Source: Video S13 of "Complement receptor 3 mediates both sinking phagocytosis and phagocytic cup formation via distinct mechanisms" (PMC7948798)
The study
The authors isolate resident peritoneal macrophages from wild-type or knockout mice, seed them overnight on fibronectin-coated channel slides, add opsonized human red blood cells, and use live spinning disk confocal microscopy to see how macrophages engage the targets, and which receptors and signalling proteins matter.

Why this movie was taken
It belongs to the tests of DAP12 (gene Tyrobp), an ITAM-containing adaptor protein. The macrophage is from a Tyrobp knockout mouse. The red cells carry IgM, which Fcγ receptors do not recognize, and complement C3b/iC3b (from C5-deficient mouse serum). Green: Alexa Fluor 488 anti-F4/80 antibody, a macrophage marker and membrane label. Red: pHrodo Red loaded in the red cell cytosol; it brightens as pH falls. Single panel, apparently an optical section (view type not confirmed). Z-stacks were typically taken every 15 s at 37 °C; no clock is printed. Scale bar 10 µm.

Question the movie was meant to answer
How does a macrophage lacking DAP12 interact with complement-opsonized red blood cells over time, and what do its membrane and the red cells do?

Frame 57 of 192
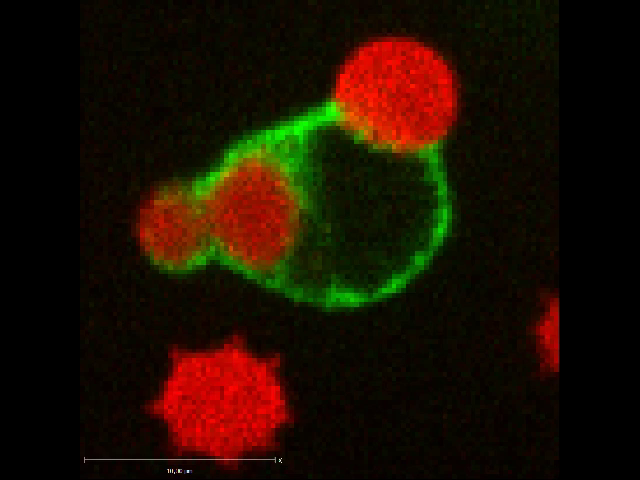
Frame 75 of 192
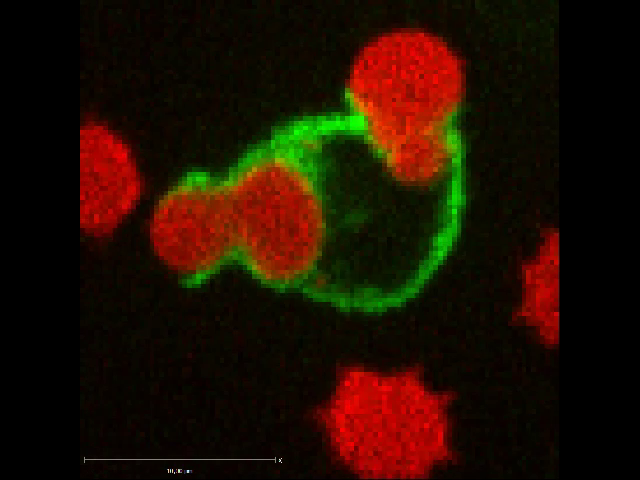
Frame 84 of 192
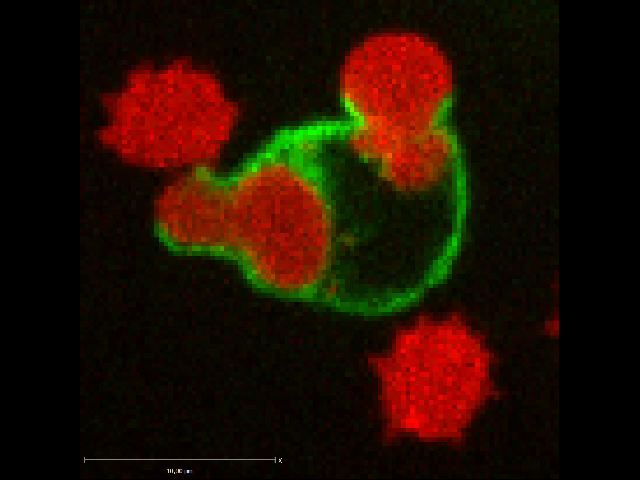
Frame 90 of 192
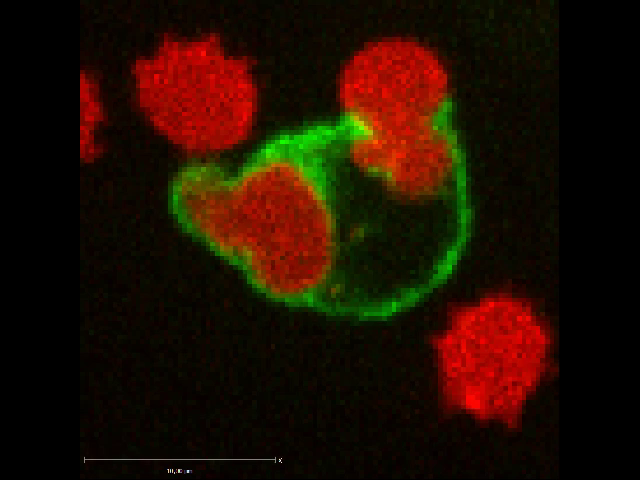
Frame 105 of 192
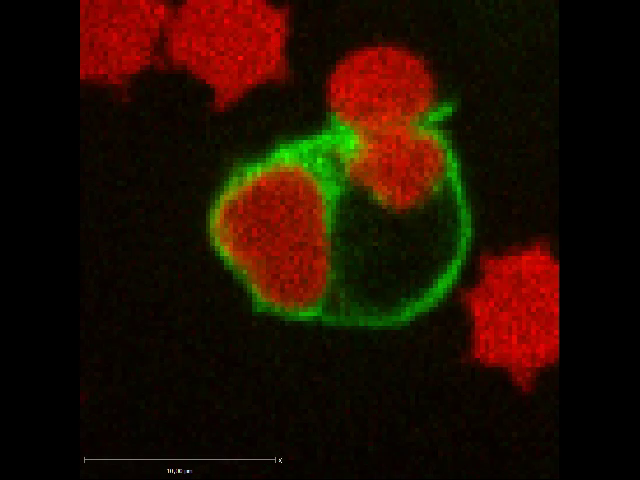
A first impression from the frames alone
F4/80 appears depleted from the deep part of the phagocytic membrane while the rim, lips and outer border stay rich. Seen: early contact with the second target carries a clear F4/80 line (frames 21-39). As the red cell pushes inward, the membrane around its deep face shows little or discontinuous F4/80 (frames 75-105). The rim, the lips and the region between the targets stay bright, and at the end the outer borders are brighter than the inner faces. Inference: F4/80, a large adhesion-GPCR ectodomain, may be squeezed out of the tight receptor-bound contact. Alternatively it may be removed from the cup base, or newly delivered base membrane may be unlabelled. Known: large ectodomains are excluded from tight contacts in other phagocytic and immune synapses. If this holds, an F4/80-poor face does not mean missing membrane, which affects how ring closure is read here.

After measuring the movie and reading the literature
Macrophage surface marker fades where it engulfs cells
In 3 of 5 measured mouse macrophages the pre-stained surface marker F4/80 faded on the membrane touching a red cell as it sank in, about three- to fourfold in this movie, but one cell of the same genotype did not show it, and why it fades is untested.

What could not be tested comes first. The movie has no lipid dye or second membrane protein on the macrophage, so a loss of F4/80 cannot be separated from a loss of membrane folds. The cause is therefore inferred.

What is seen is fading. A macrophage stained with an F4/80 antibody swallows two complement-coated red cells. In green alone, the face under the second cell begins about as bright as free membrane of the same frame (ratio 0.85-1.18, frames 15-27), reaches 0.45 at frame 50 and about 0.1 at frame 71; the first target falls from about 1.0 to about 0.3. Same-frame ratios argue against bleaching, and few pixels are saturated later. The lowest values are exaggerated, because at frames 64-105 green haze and a blurred red edge indicate tilted membrane. With a sharp edge, frames 118-145, the deep face is a thin continuous line at about a quarter of free membrane. The loss is thus three- to fourfold, starts in shallow contact, and the apparent gaps are partly optical. Ratios rise again late, partly because free membrane dims, and bright outer borders may be two stacked membranes, so depletion lasting to the end is weakly supported.

Progressive fading occurred in 3 of 5 cells measured: this one, a Syk-deficient cell (S9, about 0.9 to 0.35) and a double-knockout cell (S12, 1.35 to 0.42). S11 is modestly low throughout (0.49-0.81). S14, the same genotype as this cell, shows none (0.72-1.46), which also shows that the measurement can report a bright deep face. No wild-type section was measured. Obligatory squeezing-out of F4/80 is thus refuted for these contacts, and nothing ties the effect to DAP12.

Cells were stained for 20 minutes and washed before red cells were added, so membrane delivered later would be dark. My best account, about 50%, is that labelled folds are pulled smooth and the base is extended with less-labelled membrane. Against it, the second target loses label at near-constant in-plane contact length, and S11 does not progress. Exclusion stays at about 25%.

Fig. 8A shows this cell, and I found no remark on F4/80 distribution in the figures, Methods, legends and passages read. The nearest paper opened, PMC13070255, cites exclusion of CD45 from IgG contacts by an integrin ring. What is left as new is a variable F4/80 dimming in complement sinking, a new case of a known kind. In practice, a dim F4/80 line does not mean absent membrane.

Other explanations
(1) Exclusion of the long F4/80 ectodomain plus bound IgG from CR3-iC3b contact: about 25%. For: loss begins in flat contact at constant arc, spans the contact, and lips stay bright; S11 is low from early contact. Against: near-full label in early contact in S13, S9 and S12, and no depletion in S14 with the same opsonin, genotype and antibody. Needs a short-ectodomain marker; untested.
(2) Optical: tilted cup membrane, haze, and double membrane at outer borders: about 10% as main cause. It inflates the loss at 64-105 but does not explain the dim line with a sharp edge at 118-145.
(3) Removal of antibody-bound F4/80 by endocytosis or cleavage: about 5%. Faint interior green is visible, not quantified.
(4) Photobleaching or saturation: rejected as main cause; same-frame ratio, and target 2 falls about tenfold on this measure while the free integral stays mostly 70-107 over frames 50-137.
(5) DAP12 loss: not supported; S14 lacks the effect with DAP12 missing, S9 has it with DAP12 presumably present. No wild-type section was measured, so this is not a controlled test.

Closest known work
Nearest paper opened: PMC13070255 (keyword passages). It states that in IgG phagocytosis a ring of alphaMbeta2 integrin excludes CD45, CD148 and heavily glycosylated proteins from the synapse (citing Freeman et al. 2016 Cell, not opened) and that CD47/SIRPalpha are not excluded in efferocytosis. Same: a large surface protein becomes scarce in a phagocytic contact. Different, and all that is left as new: the protein (F4/80), complement sinking uptake, onset after near-full label, and variation between cells (3 of 5). Exclusion itself is not shown here.
PMC7858061 (abstract only): CD45 segregates from clustered receptors at particle contacts. Same class, different protein and target.
PMC13720194 (abstract only): bystander proteins and adhesion height affect Fc-receptor contact. Related idea; not F4/80 or CR3.
PMC7948798 (source, opened) and PMC8191298 (opened by keyword): same cells, no F4/80 distribution result found.
Searches pairing F4/80 with phagocytosis found no report of F4/80 depletion; they match titles and abstracts of open papers only.

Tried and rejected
A first ray measurement using the whole free border picked interior structure late on; free membrane was then restricted to one arc. Integral times arc squared fell from about 33 (frames 24-27) to 3.5 (frame 71), but it assumes rotational symmetry and the exaggerated baseline, so it is not relied on. Red overlay, saturation and bleaching rejected as main causes. Universal size exclusion rejected by S14. True gaps in the membrane label not supported.

